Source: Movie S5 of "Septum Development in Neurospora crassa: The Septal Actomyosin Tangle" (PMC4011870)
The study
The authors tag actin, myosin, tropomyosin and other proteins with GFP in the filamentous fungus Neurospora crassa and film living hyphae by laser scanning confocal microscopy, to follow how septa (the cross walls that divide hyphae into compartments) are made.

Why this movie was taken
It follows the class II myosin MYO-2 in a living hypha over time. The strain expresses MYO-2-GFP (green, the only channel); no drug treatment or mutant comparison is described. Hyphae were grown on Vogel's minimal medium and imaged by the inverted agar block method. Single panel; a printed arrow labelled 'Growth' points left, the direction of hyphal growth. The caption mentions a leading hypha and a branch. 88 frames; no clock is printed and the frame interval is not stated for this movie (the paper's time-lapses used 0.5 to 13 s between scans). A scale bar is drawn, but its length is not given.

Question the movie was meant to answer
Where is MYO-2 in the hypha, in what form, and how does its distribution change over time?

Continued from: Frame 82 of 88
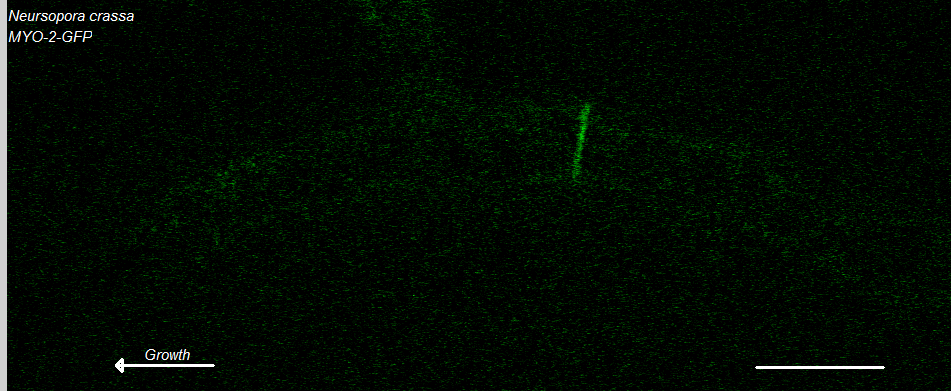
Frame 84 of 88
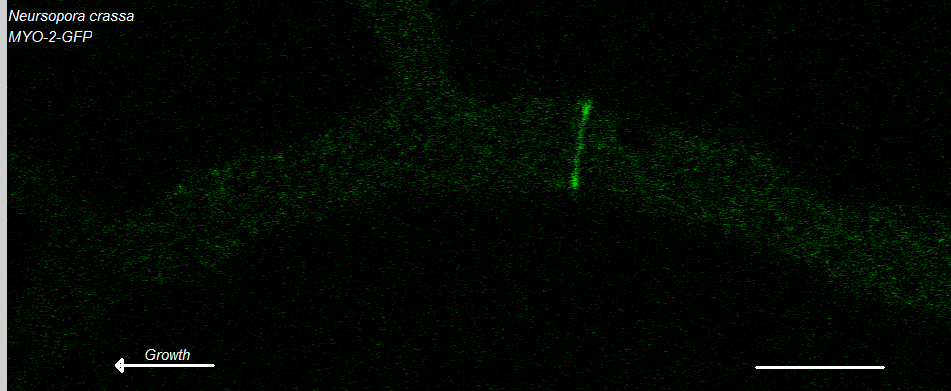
MYO-2 is still held in a full-width ring, and the return of focus between frames 82 and 84 helps show its shape. The ring was shorter and evenly bright when the cytoplasm looked dim. With the hyphal edges sharp again at frame 84, it spans the whole width as a thin line with bright feet and a weaker middle. That fits a cortical hoop cut first near its top or bottom and then near its middle, rather than a filled disk. It also confirms that the shortening and dimming in my last note came from focus: the ring has not constricted, and diffuse MYO-2 persists on both sides of it.

Just behind the ring, a small pocket at the branch-side edge lacks MYO-2, probably a vacuole or other organelle excluding the cytosolic pool, though it is clear in only one scan.

In the leading hypha, faint specks persist at the edges, mainly the branch-side one, so loose assemblies remain tipward without forming a second band.

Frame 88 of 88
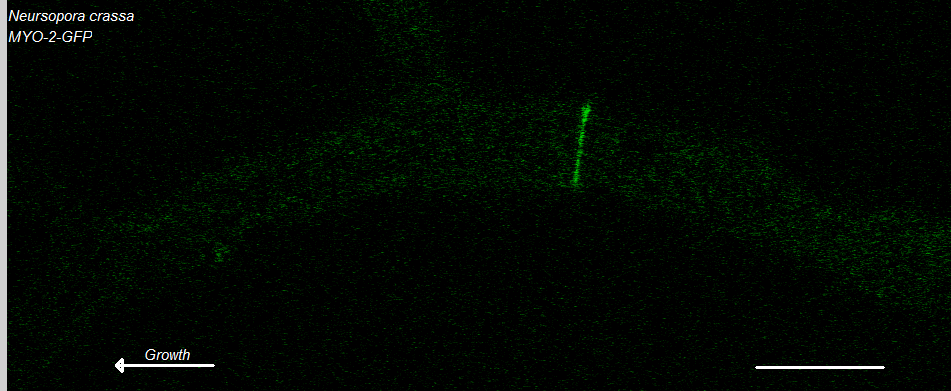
MYO-2 ends the movie in a stable, full-width ring, while a small part of the loose array keeps reorganising in the leading hypha. There, a speck at the branch-side edge and a patch at the opposite edge are both visible by frame 86. A faint oblique strand seems to run between them by frame 87, and by frame 88 mainly the opposite patch remains, in nearly the same place. This again looks like a cortical site holding MYO-2 while the actin strands attached to it turn over, and no second band forms.

The ring keeps its position, tilt and span, so MYO-2 gathers and compacts long before any closure begins; constriction, and the wall growth that other fungi couple to it, lie beyond this movie. The ring stands out more because the cytoplasmic signal dims, which bleaching or focus drift could cause, so it is not evidence of recruitment. The pocket behind the ring stays dark through frame 86 and then blurs into its surroundings, which supports a real organelle excluding MYO-2 that later moved or left the focal plane.

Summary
Neurospora appears to build its septal ring by gathering a loose, mobile MYO-2 network rather than placing a ring directly. No clock is printed, so times are frame numbers. At first MYO-2 formed cortical patches and strands well behind the branch, with a diffuse pool elsewhere. Through frames 1-32 the network moved tipward by about two and a half hyphal widths, partly by loading sites ahead while older ones faded (seen at frames 19-20), with some pulling or flow possible. Cables repeatedly changed angle and brightness (frames 23-31), narrowed to a pair (frames 32-34), and merged into one compact band by frame 42, when the front foot swung rearward. Bipolar MYO-2 filaments sliding shared actin could explain this, but actin is not labelled. The ring then held its place and nearly its full width to frame 88. From frame 48 a looser array formed ahead, touched the ring until about frame 61, and reached the branch junction. It then travelled on in the leading hypha and faded in the branch. No clear constriction or wall growth was visible.

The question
The movie answers this clearly for location and form, and partly for mechanism. MYO-2 occurs in three forms: a diffuse cytoplasmic pool throughout, a loose network of patches and cables (frames 1-31, clear in 27), and a compact ring spanning the hypha (frames 42-88). The network moves tipward and condenses into the ring (frames 32-42), much as myosin II strings coalesce into septal rings in Aspergillus (PMC3281053). A second loose array then appears ahead (frames 48-52), peaks at the junction near frame 68, and leaves it by frame 77 without making another ring. A hoop rather than a disk is inferred from bright feet and focus changes (frames 82-84). Rates in real time, ring closure, and whether cables slide or turn over cannot be determined here.

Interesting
1. After ring formation, a loose array joined to the ring separates and moves tipward, on one side only. In Aspergillus, myosin II strings leave septa after constriction (PMC3281053); here they appear before any visible closure. They may seed the next septum. Fairly sure of the movement in the leading hypha, unsure of the source and role. Test: longer, timed 3D imaging until the next septum, with ring MYO-2 photoconverted to separate transport from new assembly.

2. Two cables merge as one foot moves rearward and the band pivots (frames 34-42). This suggests zipping by MYO-2, with orientation corrected late. Fairly sure of the merger, unsure of the force. Test: fast 3D imaging with an actin marker, laser cutting, and conditional loss of MYO-2 motor activity.

3. Some edge patches persist while attached strands change (frames 56-66 and 86-88). They may be temporary cortical anchors or actin-nucleating sites. Low to moderate confidence, because focus varies. Test: co-image formin, anillin or septins, and measure MYO-2 exchange by photobleaching.

